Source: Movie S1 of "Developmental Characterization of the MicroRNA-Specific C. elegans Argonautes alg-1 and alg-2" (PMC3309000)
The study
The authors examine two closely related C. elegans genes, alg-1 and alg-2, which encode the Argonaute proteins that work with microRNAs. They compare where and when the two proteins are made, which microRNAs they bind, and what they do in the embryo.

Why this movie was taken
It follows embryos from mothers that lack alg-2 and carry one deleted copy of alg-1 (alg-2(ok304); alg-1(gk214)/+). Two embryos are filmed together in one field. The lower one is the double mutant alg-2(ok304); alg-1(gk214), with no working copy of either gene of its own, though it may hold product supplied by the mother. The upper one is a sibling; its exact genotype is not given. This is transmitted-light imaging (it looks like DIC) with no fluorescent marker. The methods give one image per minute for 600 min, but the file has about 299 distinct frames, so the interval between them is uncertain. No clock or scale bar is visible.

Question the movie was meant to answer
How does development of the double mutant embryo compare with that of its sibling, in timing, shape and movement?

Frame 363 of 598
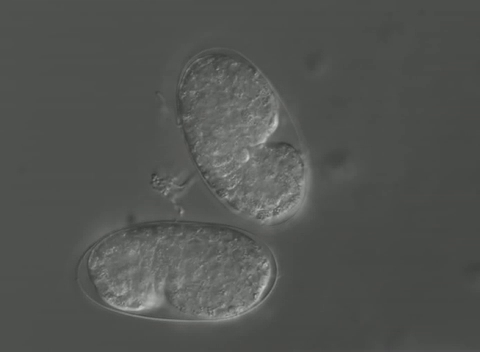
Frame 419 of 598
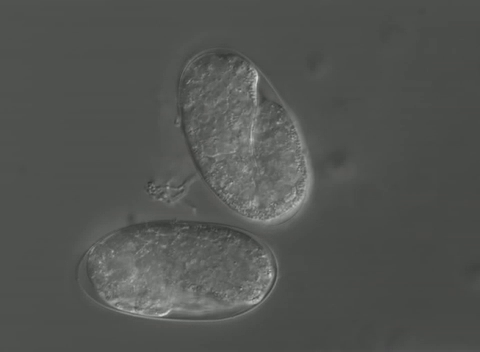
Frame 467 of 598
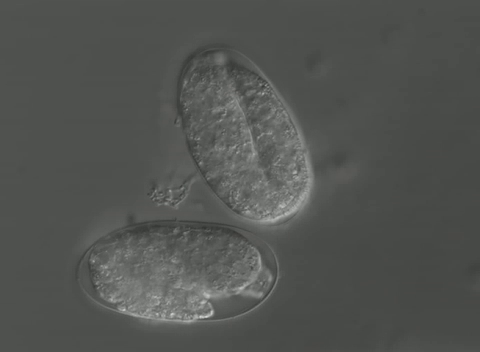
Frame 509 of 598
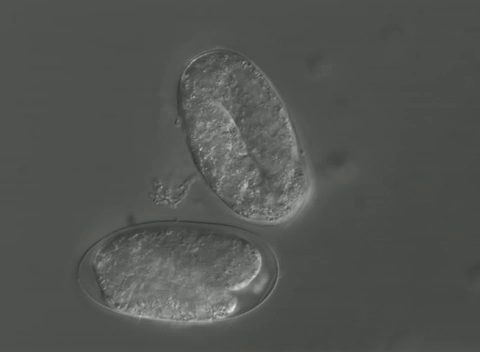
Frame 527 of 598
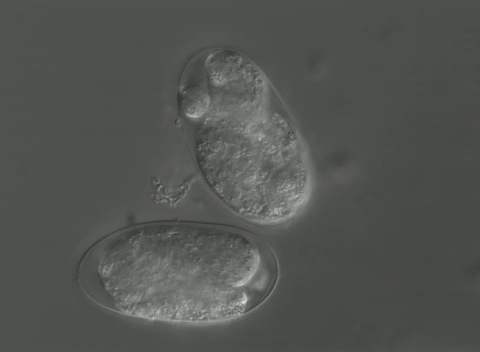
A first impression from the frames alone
Possible sharp tail retraction between frames 443 and 460, not just a stall. Seen: at 426-443 tissue lies along the lower flank with a seam reaching well toward the head pole. By 460 that flank is empty fluid and a blunt, sharply outlined tail lobe ends much further back. The head has also withdrawn from its pole. Inference: if the flank tissue at 443 was tail, the fold pulled back by a large part of the eggshell length in under 17 frames, about 50 frames after twitching began. That would be active or elastic retraction after partial elongation, different from simply failing to lengthen. The notes treated the earlier tissue as partly out of focus. Rotation bringing a shorter tail into view is the main alternative.

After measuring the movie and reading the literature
Apparent tail retraction is not backward tail movement
In one worm embryo lacking two microRNA Argonautes the tail seems to pull back, but tracking shows the visible tail lobe moving towards the head while other tissue lifts off the flank; why the tissue lifts cannot be settled from a single focal plane.

What cannot be tested comes first: body length in three dimensions. The movie is one focal plane of one double mutant embryo, so a shortening hidden in depth is not excluded.

The first reader suspected that the embryo, after stretching part-way, pulled its tail back sharply between frames 443 and 460. The picture does change. At 440-444 a tapered strip of tissue lines the lower flank and reaches almost to the head end; by 458-460 it is gone, fluid fills the space, and a blunt lobe stands well behind the head. Frames do not repeat and debris and sibling stay equally sharp, so it is no splice or refocus.

The retraction reading is not supported. The lobe is already visible behind the strip at frame 420, and its front moves towards the head, from x=174 at frame 442 to 202 at 460 and 224 at 500, with 7 of 9 steps forward in the disputed interval. In the lobe 13 of 17 tracked points move headward and none back. In the strip 23 of 24 points move up, and only 5 of 24 move back by 5 px or more. The same tracker recovers artificial backward shifts, so it would have seen a backward flow. The clearance is smooth, about half a pixel per frame.

What is seen instead is a shift inside the shell: the lower lobe goes headward while mid-body, dorsal side and head rim drift the other way. Whether the lobe slides or lengthens cannot be told. I first favoured a roll about the long axis, but the sideways flow is not coherent across the embryo, so a rigid roll is not supported; local twist or lifting out of plane remains inferred. Apparent tail reach also jumped reversibly once twitching began at 395. In one such drop of 36 px texture did not move back, in another it did by about 6 px, and a third could not be tracked. A local body-wall bulge is a fair rival, given the muscle and fibrous organelle gaps in Fig. 8. The small retreat of the head rim and the few backward flank points are the evidence left for shortening.

Fig. 7 prints the after-state at 450 min and the advanced lobe at 525 min without comment; the text reports a 2-fold arrest with twitching. The nearest paper opened, PMC11189629, describes contraction-driven bending, rotation and torsion and mentions retraction in pak-1 mutants. What is left is a description of one shift in one embryo, including that its lobe keeps advancing well after the arrest marked at 375 min. It scores low.

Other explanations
1. True shortening of the body after partial elongation (first reader's reading): about 7%. For: 2D reach on the lower flank falls; the head rim retreats about 10 px by 470; 5 of 24 flank points go back. Against: lobe advances 28 px in 442-460; the flank does not flow back as a body although the tracker recovers imposed backward shifts; smooth, not abrupt. Not excluded in 3D.
2. Local body-wall bulge or collapse where muscle attachment is poor, the blunt lobe being the bulge: about 15%. For: lobe outline appears abruptly at 420; flank and lobe textures move in different directions, which a rigid roll does not explain; interrupted fibrous organelles and muscle in Fig. 8. Against: no marker in this embryo; the lobe later behaves as the leading end of the lower limb.
3. Refocus, stage drift or splice: under 3%.
The translucent head flap (detached layer or out-of-focus head) is a separate point and cannot be resolved.

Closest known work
Nearest: PMC11189629 (opened, passages): contraction in elongating embryos gives bending, rotation and torsion in the shell; it also notes that pak-1 mutant cells lead to embryo retraction. Same kind of movement; theory, no Argonaute mutants. Left as new: only a frame-by-frame description of one shift in one double mutant embryo.
PMC3309000 (opened): same movie; before and after states printed, transition not described.
PMC5371431 (opened, passages): cytochalasin makes elongated embryos retract (citing Priess and Hirsh 1986), so true retraction is a known kind; different cause.
PMC5769628 (opened, passages): noah-1/2 embryos bulge, arrest and rupture; bulging resembles rival 2, no rupture noticed here.
PMC4395870 (opened, passages): pharynx pulls the anterior epidermis inward; a lead for the head flap only.
PMC7758728 (opened, passages): microRNA depletion blocks morphogenesis; miR-51 family loss gives later elongation defects.
PMC3419604 (opened, passages): Pat mutants are paralysed at 2-fold; here the embryo twitches.

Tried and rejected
Rigid roll of the whole embryo, my first explanation, was demoted after the flow test. The margin trace at x=205 and 215 failed (wrong automatic shell row); only x=225 and 235 and the vertical kymographs are used. The front trace at y=313-315 caught shell glow and flank tissue, so y=316 was used, from frame 382 on; it is capped at 231 px. A texture-based tissue-area estimate was discarded because its contour missed much of the embryo. Some individual patches in a check latched onto the moving margin, so grid counts are preferred. The twitch-onset comparison with the sibling was dropped: lower egg 395, upper 383 by threshold, but the upper signal also counts growth. The sibling was viewed but not tracked as a control. Searches for a matching shortening phenotype gave none.

